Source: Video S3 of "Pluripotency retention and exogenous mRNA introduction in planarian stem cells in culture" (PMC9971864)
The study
The authors look for conditions to keep neoblasts, the adult stem cells of the freshwater planarian Schmidtea mediterranea, alive outside the animal, and test ways to isolate them by flow cytometry and to deliver exogenous mRNA into them.

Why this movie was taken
It follows live SiRNeoblasts, cells dissociated from planarian tails, stained with the cell-permeable far-red DNA dye SiR-DNA and with CellTracker Green, and sorted by DNA content (about 4N) and high CellTracker signal. Magenta is taken to be SiR-DNA, marking DNA; no separate green or bright-field channel is seen in the two frames checked. Single small field with a few cells and a magenta scale bar whose length is not given. No clock is seen; the methods give 5-min intervals for 24-48 h for time-lapse of cultured cells, but the exact interval, start time and medium of this clip are not stated. The movie number is inferred from file order and the magenta signal; Video S5 is a similar SiR-DNA movie.

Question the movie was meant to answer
What happens to the DNA of isolated neoblasts over time in culture?

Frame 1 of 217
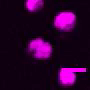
These are neoblasts, the only somatic cells that divide in a planarian, now taken out of the tail and away from the muscle, gut and other tissues whose signals normally support them. In the animal they cycle to renew themselves and supply progenitors for every tissue. A neoblast is small, with a large nucleus in a thin rim of cytoplasm, so SiR-DNA, which fluoresces on binding DNA, lights up much of the cell. Sorting at about 4N selects cells that have replicated their genome and should be in G2 or M. The experiment therefore asks whether that doubled DNA goes on to condense and separate into two daughters, stays arrested, or collapses and breaks up as the cell dies.

At the start, four separate DNA masses are in view, one cut off by the field edge. Three stain strongly, and their broad, rounded outlines fit interphase nuclei, probably in G2; no clear metaphase plate or separating pair of chromosome sets is visible. The central nucleus is dimmer and notched, as if two-lobed. It could be an indented nucleus, two touching nuclei or an early change in chromatin shape, and a single coarse, partly saturated frame cannot tell these apart or show viability.

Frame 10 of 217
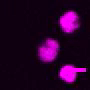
The sorted neoblasts have kept their DNA in whole nuclei, with no division or fragmentation so far, but the nuclei are mobile and pliable. In the central cell the notch persists while swinging from one side of the nucleus round to the top, with the two lobes joined throughout. That favours one indented nucleus turning or reshaping over my earlier alternative of two touching nuclei. Its upper-right neighbour goes from smooth to distinctly lobed, becomes compact again, then regains a shallow notch. Such reversible changes do not suggest progressive mitotic condensation or apoptotic breakup.

The nuclei shift by different amounts, and the cell at the edge leaves the field, so the whole field is not simply drifting. In the matching bright-field movie of this field, a granule-bearing, cytoplasm-rich side of the central cell goes round together with the notch, so the nucleus and its surrounding cytoplasm probably turn as one. The cells stay round there and put out only small, short-lived blebs, which fits rolling or blebbing better than a spread, crawling cell. The lowest nucleus stays round and strongly stained, shifting only slightly. Whether these cells are arrested in G2 or merely waiting to enter mitosis remains open.

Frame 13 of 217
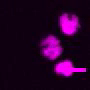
The neoblasts still hold their DNA in three whole nuclei, and all three are now turning or changing shape. In the upper-right cell, the shallow notch on one flank becomes a deep cleft at the top, with its two lobes still joined below. This suggests that the nucleus or whole cell turned while the indentation deepened. The cleft may be a cytoplasmic pocket pressing into the nucleus, or a DNA-poor nucleolus near its rim; SiR-DNA shows only where DNA is scarce.

In the central cell the notch moves to the side and a fainter band crosses the nucleus. Because this appears only in the latest frame and the halves remain joined, it could be a fold or tilt and is not evidence of chromosome separation.

The lowest nucleus, steady earlier, lengthens, then broadens and approaches the central cell. In the matching bright-field movie the two cell bodies meet at frame 12, so this is the first contact between tracked cells, even though their nuclei stay apart. The cells move in different directions, which argues against shared drift, but active movement and passive rolling both remain possible.

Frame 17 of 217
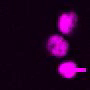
The neoblasts keep turning or reshaping their nuclei without dividing. In the central cell, the band that seemed to split the nucleus disappears and its halves merge into one rounded mass, so it was probably a fold or a tilted view, not separating chromosomes. The notch becomes a DNA-poor patch with a faint stained rim outside it. This fits a nucleolus near the nuclear edge or a cytoplasmic pocket seen more nearly face-on, though out-of-focus DNA could also close the outline.

The upper-right cell loses its deep top cleft within a single frame step, leaving a bright oval with a dimmer flank that persists. Rotation could bring a thinner lobe to the side; chromatin gathering on one side is another possibility, but no separate fragments appear. The central cell moves closer to this neighbour, while the lowest nucleus regains a rounder outline, showing that its elongation was reversible. None of this yet indicates exit from G2.

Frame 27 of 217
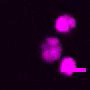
The neoblasts remain undivided, and the central cell now reveals more about its DNA-poor patch. Over several frames the patch extends inward, then opens to the nuclear edge as a deep cleft, leaving the upper lobe hooked over it but still joined along the opposite side. This favours a cytoplasmic pocket indenting a pliable nucleus over an enclosed nucleolus, though a nucleolus at the rim could look similar. The cleft then becomes shallower, and faint stain fills that flank beside a small upper lobe. The nucleus also looks dimmer and softer, probably from tilting or moving out of focus; one frame cannot show DNA loss.

The upper-right nucleus keeps its bright body and dimmer flank as it changes orientation, and the flank ends as a distinct, attached lobe. Such persistence suggests a lasting asymmetry in one turning nucleus. The central nucleus ends somewhat farther from the upper one and closer to the lowest, which stays compact. In the matching bright-field movie all three cell bodies nevertheless remain in a touching chain with the central cell in the middle, so the contact lasts while the nuclei shift inside or with their cells. No chromosome separation or apoptotic breakup is visible.

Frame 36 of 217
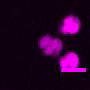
The neoblasts keep their nuclei whole but strongly pliable, and the lowest cell, until now the most compact, joins in. Its nucleus flattens, becomes briefly two-lobed with a notch facing the central cell, then rounds partly while keeping a shoulder; the scale bar hides its lower edge. Lobing is therefore not peculiar to one abnormal cell. Amoeboid cells elsewhere bend their nuclei this way as they crawl, so cytoskeletal pushing is possible here, although rolling could expose existing folds.

The central nucleus first fills out into a smooth, broad mass, then a cleft reappears on its lower flank and the nucleus lengthens and looks mottled before ending in joined lobes. The return of sharp internal detail supports tilt or focus, rather than DNA loss, as the cause of its earlier softness. The upper-right nucleus opens deep clefts, then looks compact again within the last frame step, as its cell jumps outward by about a third of a nuclear width. Its distance from the central nucleus hardly changes in that step, so the cell swings round its neighbour, and the sudden loss of clefts fits rolling. These reversals do not suggest mitosis or apoptotic breakup, and G2 exit remains undemonstrated.

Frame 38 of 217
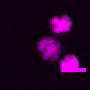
The upper-right neoblast swings back after its jump, moving sideways by about 40% of a nuclear width while staying at the same distance from the central cell, and its nucleus reopens as it goes. The matching bright-field movie shows the two round cell bodies in contact, so this looks like one cell pivoting on another, not crawling free. Most of the displacement comes in the first frame step, when the compact nucleus shows indentations at the top and on the side facing its travel. In the next step it moves little, but the leading lobe becomes brighter and more distinct while staying broadly joined to the main mass. A pivoting, rolling cell could turn a hidden lobe into view; cytoskeletal force on a soft nucleus could also raise it. The other two nuclei shift only slightly, so drift of the whole field cannot explain the movement.

The central nucleus closes its lobed outline into a rounder mass, with a brief side notch and then a dimmer lower flank, continuing its reversible reshaping or turning. The lowest stays bright and compact, though the scale bar hides its base. No nucleus shows chromosome separation or fragmentation.

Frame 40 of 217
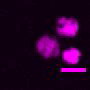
The upper-right neoblast reverses course and swings outward again, still touching the central cell in the matching bright-field movie and at nearly the same distance from it, so it rocks back and forth on its neighbour and does not migrate in one direction. In the first step all three nuclei rise together, so some of that shift may be drift. In the second the upper nucleus comes down as the lowest keeps rising, which drift cannot explain. The lobe I called leading now trails, weakening the idea that forward crawling pushed it out. It first dims into the flank, then reappears above a DNA-poor pocket that nearly closes at the nuclear edge, as in the central cell earlier. An indentation turning into view fits best; a nucleolus near the rim remains possible.

The lowest nucleus clears the scale bar and proves whole, smaller and brighter than the central one. Its whole cell is also smaller in bright field, so part of the difference is cell size; denser chromatin, orientation or focus could add to it, and saturation hides its texture. The central nucleus only shifts its notch and dim flank, with no sign of division or breakup.

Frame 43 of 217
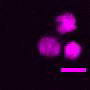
The neoblasts stay undivided, and the lowest cell now makes the largest move. After all three nuclei dip together, probably drift, the lowest rises by nearly half a nuclear width in one frame step while the others shift much less. Its distance from the central nucleus stays almost constant as it closes on the upper one, and in the matching bright-field movie its round body stays against the central cell. It therefore travels round its neighbour's surface, as a rolling or pivoting attached cell would, though an active push or a bleb could have started it. Its nucleus stays compact and becomes rounder, so the move does not visibly distort it.

The upper cell's DNA-poor pocket fades, returns as a small patch on the same flank, then opens to the edge as a shallow notch. This again favours an indentation seen from changing angles, though a nucleolus at the rim remains possible. The central nucleus briefly shows dark internal patches, then becomes broad and more even, so those patches were not lasting condensation. No chromosome separation or apoptotic breakup appears.

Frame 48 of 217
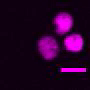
The three neoblasts stay undivided while their nuclei keep turning and folding. The central cell gives the clearest case for turning: its broad nucleus lies flat, then its long axis swings until it is nearly upright, with a thin DNA-poor slit facing the neighbouring cell. A steady swing fits rotation better than random reshaping, though some deformation may accompany it.

The formerly lowest nucleus, round after its burst of movement, becomes heart-shaped with a top groove, fills out, lobes again toward the central cell, then ends broader and closer to the upper cell. Its larger outline probably reflects flattening or a new viewing angle, since SiR-DNA area does not measure DNA content. The upper nucleus deepens its side notch into a pocket overhung by a lobe, then loses it within a frame step and becomes compact, again favouring an indentation over an enclosed nucleolus.

In the matching bright-field movie the formerly lowest cell now reaches the upper one, closing the touching chain into a triangle in which each cell meets the other two. Contact is therefore seen, but whether adhesion molecules hold it is a guess. No chromosome separation or apoptotic breakup appears.

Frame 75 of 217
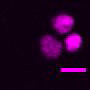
The neoblasts now stay together as a touching trio and remain undivided, while their nuclei go on turning and folding. No cell repeats the earlier bursts of travel. In the matching bright-field movie each round cell is held against the other two, which leaves little room to pivot; adhesion or settling onto the dish could add to this.

The right-hand cell, formerly the lowest, shows the turning best. Its notch goes from the upper edge to the outer flank and then lower, before a dimmer lengthwise band appears within the nucleus and fades. This fits a furrow rotating into face-on view. The nucleus ends narrower, supporting viewing angle or flattening as the cause of its earlier breadth. The upper nucleus opens a cleft on its underside, which then closes into a DNA-poor patch rimmed by stain, repeating its earlier pattern.

The central nucleus becomes dimmer and softer-edged, and the upper one ends dimmer too. Defocus, bleaching or dye loss could explain this, as could chromatin loosening; saturation hides whether the right-hand nucleus also fades. No chromosome separation or apoptotic breakup appears.

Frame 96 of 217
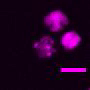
The central neoblast appears to be entering mitosis: its chromatin is reorganising in a way that turning or folding cannot explain. Its broad nucleus first stays smooth and dims further, then becomes granular from about frame 86, and by frames 91-94 draws into a smaller, ragged clump with projecting arms, before ending as a mottled body with several bright SiR-DNA spots. The stained area shrinks by about a quarter and the stain within it brightens and becomes more uneven, while the total signal falls only slightly. That is what condensing chromosomes should do; arms reaching beyond a smooth nuclear outline suggest prometaphase, probably after the nuclear envelope has opened.

Death is the main alternative, since dying chromatin also clumps. But the matching bright-field movie shows the cell still round, full-sized and smooth-edged, without the shrinkage or breakup expected of apoptosis, and its dark granules gather near the middle. No metaphase plate or separating sets are seen yet. The neighbours stay bright, so bleaching alone cannot explain the change.

The other two nuclei stay whole. The right-hand one lengthens, then rounds up, while the upper one ends with a bright ridge between dimmer flanks, consistent with continued folding or turning. Only one cell is changing, not the whole culture.

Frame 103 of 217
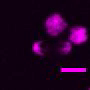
The central neoblast is dividing: its condensed DNA has split into two sets that move apart. The chromosome mass stays mottled and whole through frame 100, when it lengthens, and by frame 101 two masses lie on opposite sides of a DNA-poor gap, fitting anaphase. The sets move apart fast, from nearly one to more than one nuclear diameter between frames 101 and 103, and the left set becomes a compact crescent with its tips toward its sister, probably trailing chromosome arms. No metaphase plate is seen, perhaps because it was brief or tilted.

The matching bright-field movie shows the cell stretching along the same axis from frame 100 and a waist pinching in between the two sets at frame 103, so cytokinesis has begun. The brighter set switches from right to left, which suggests focus or orientation rather than unequal inheritance. The right-hand neighbour shifts outward as the lengthening cell presses against it, so it is probably pushed.

At least one sorted cell has therefore left G2 in culture, while the other two nuclei remain whole.

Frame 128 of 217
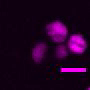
The divided neoblast completes cytokinesis and leaves mitosis. The matching bright-field movie shows the waist closing at about frames 104-105, giving one large and one clearly smaller daughter cell, the larger on the left. The small one has a faint outline partly behind its neighbours, so its size is approximate, but the division looks unequal, as in one of the study's other two division movies and unlike the evenly split one.

The two DNA sets then loosen into daughter nuclei, as expected in telophase and early G1. The left set stays a crescent through frame 115, then becomes a smooth, dimmer oval; the right set smooths earlier. A faint strand reaches from the left set toward its sister and probably spans the gap around frames 107-113, then is gone by frame 120. It could be trailing chromosome arms or a thin chromatin bridge; SiR-DNA itself causes anaphase bridges in illuminated human cells [PMC10509460], which is only a possible cause here. Neither set breaks up. Each daughter is dimmer than its undivided neighbours, which fits half the DNA in decondensing chromatin, though focus may contribute.

The daughter nuclei draw somewhat closer by about frame 108 as the cells round up, so spindle-driven separation has ended.

The right-hand neighbour gains a DNA-poor slit that nearly crosses it, then becomes patchy without separating. A turning fold is likeliest, though early chromatin condensation is possible. The upper nucleus stays whole.

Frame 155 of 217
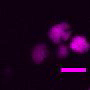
The two daughters are holding their DNA as separate, whole nuclei, as expected of cells that have finished mitosis and entered G1. They neither rejoin nor break up, and their spacing hardly changes, so the division has outlasted telophase. The left daughter's nucleus stretches and tilts around frames 141-146 while its cell stays round in the matching bright-field movie, then rounds up, showing that it is as pliable as the undivided nuclei. It stays broader and slightly dimmer per area than its sister, but its total signal is higher, by about half. The smaller daughter lies partly behind its neighbours and probably off the focal plane, so this does not show unequal DNA, and unequal size alone does not show unequal fate.

In the right-hand neighbour, the slit turns upright and opens as a deep cleft at the top by frame 137, then disappears, leaving a compact, bright nucleus. That weakens my suggestion of early condensation and favours a turning fold.

The upper nucleus dims and opens a cleft on its outer flank, ending with joined lobes. This repeats its earlier folding, although the central nucleus also dimmed before mitosis, so preparation for division remains possible.

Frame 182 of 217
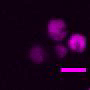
The two daughters remain whole and separate in what is probably G1, with no re-fusion, breakup or second condensation, and their spacing barely changes. The left one tilts and then rounds up again. Both dim slightly, but the two undivided nuclei lose a similar small share of their brightness, so a shared cause such as bleaching, dye loss or focus is more likely than chromatin loosening in the daughters alone.

The upper nucleus does not follow the granular, clumping course that preceded the earlier mitosis. Its cleft closes into a dimmer flank, reopens as a DNA-poor patch rimmed by stain around frame 169, then gives way to a smoother body with a dim lower side. This weakens my suggestion that its dimming was preparation for division and favours a turning indentation.

The right-hand nucleus also shows its fold again: a deep cleft opens on its underside at frame 167, it is compact at 173, crossed by a slit at 177, and has an upright slit at 182. A slit reoriented by about a quarter turn while the outline stays round fits rotation, not chromosome separation. Neither undivided cell has visibly left G2.

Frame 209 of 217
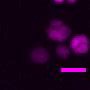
The two daughters remain separate, whole nuclei about as far apart as before, so the division still holds, with no re-fusion, breakup or second condensation. They fade further, and both undivided nuclei fade with them, by at least as large a share. A shared cause such as bleaching, dye loss or focus drift therefore explains the dimming better than continued chromatin loosening.

The right-hand nucleus keeps turning or folding: its slit opens toward the top, closes, returns as a DNA-poor patch, and gives way to patchy stain with one brighter area. The upper nucleus's dim side moves from below to the outer flank and then to the top, where it ends as a faint, attached lobe on a broader body. This again fits rotation. The central nucleus was also broad and dim before mitosis, but the upper one shows no granular clumping.

Two DNA masses appear abruptly at the top edge at frame 207 while the resident cells shift little, so some cells are still mobile. The matching bright-field movie shows them as two cells side by side; they arrive together, and no division was seen.

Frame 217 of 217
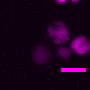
The two daughters end the movie as separate, whole nuclei, so the one division seen has held to the last frame, over nine hours after anaphase if the stated 5-min interval applies. They are faint, and the left one is softer-edged, which fits defocus or dye loss and shows no clumping or breakup.

The right-hand nucleus still reshapes quickly: it becomes smooth and compact by frame 214, then shows a deep cleft on its outer flank at 216, which partly closes into a DNA-poor patch by 217. Bright stain joins its lobes throughout, favouring a cytoplasmic indentation turning or deepening over mitosis. The upper nucleus rounds off, then regains its lobe and a notch without becoming granular.

Isolation thus did not prevent G2 exit and chromosome segregation in one cell. The other two tracked cells show neither division nor apoptotic breakup, but SiR-DNA cannot distinguish G2 arrest from delay, nor show whether the daughters remain stem cells.

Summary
Neoblasts are the planarian's dividing stem cells. These were sorted at about 4N, so each should hold replicated DNA and await mitosis. Times assume the 5-min interval, unconfirmed for this clip, although the study's other division movies carry clocks with that interval. A matching bright-field movie of the same field shows the cell outlines.

For the first 4 h (frames 1-48), three tracked cells came into contact. The outer two swung in short bursts round the central one until all three touched, while their nuclei repeatedly folded or turned. From frame 86 (about 7 h) the central cell's chromatin became granular and drew into a ragged clump, as in early mitosis. By frame 101 (8.3 h) its DNA had separated into two sets, as in anaphase. In bright field the cell lengthened from frame 100, pinched at 103 and had divided by about 105 into a large and a smaller daughter. Through frame 128 (10.6 h) the sets smoothed into daughter nuclei, probably entering G1, and they remained separate to frame 217 (18 h).

The other two cells neither divided nor fragmented. All nuclei were dimmer by the end, probably through bleaching, dye loss or focus drift.

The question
The movie answers partly. Isolated neoblast DNA can condense, segregate and re-form two nuclei: condensation runs through frames 86-100, separation through 101-103 and decondensation through about 115-128, with the daughters still whole at 217. Bright field shows cytokinesis, so this was a true cell division and not only a nuclear one. One of three continuously tracked cells did this; the others kept whole, reshaping nuclei, and none showed apoptotic breakup. No metaphase plate was seen. SiR-DNA cannot show viability, G2 arrest or stem-cell identity. A single division in a small field cannot give a division rate or show that the culture sustains proliferation.

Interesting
1. The daughters looked unequal in size, and a faint strand linked or nearly linked their DNA until about frame 118. Of the study's other two division movies, one splits unequally and one evenly. Unequal size could mark different fates, but here the small daughter is partly hidden. The strand could be normal trailing arms or a bridge, which SiR-DNA promotes in illuminated human cells [PMC10509460]. The unequal look is fairly clear, its meaning a guess. Image in 3D, then stain for smedwi-1, and repeat without the dye.

2. Cells sorted into the same 4N gate behaved differently: one divided at about 8 h, while two had not by 18 h. This could reflect different G2 positions, checkpoint arrest or impure sorting; about 88% of such sorted cells expressed piwi-1 in another study [PMC7979843]. SiR-DNA can also cause DNA damage and G2 delay in human cells [PMC5962532]. The difference is clear, but with three cells its meaning is a guess. Follow many cells at several dye doses, then stain for phospho-histone H3 and damage markers.

3. Undivided nuclei repeatedly show clefts that shift and close (frames 27, 48, 217), and the early bursts of travel keep a nearly constant distance from the central cell. Soft, indented nuclei in rolling, attached cells would explain both; in one cell the cytoplasm turned with the notch. Cytoskeletal force on the nucleus is not excluded. I am confident of the changes, less so of their cause. Image membrane, actin and lamina in 3D, with and without actomyosin inhibitors.

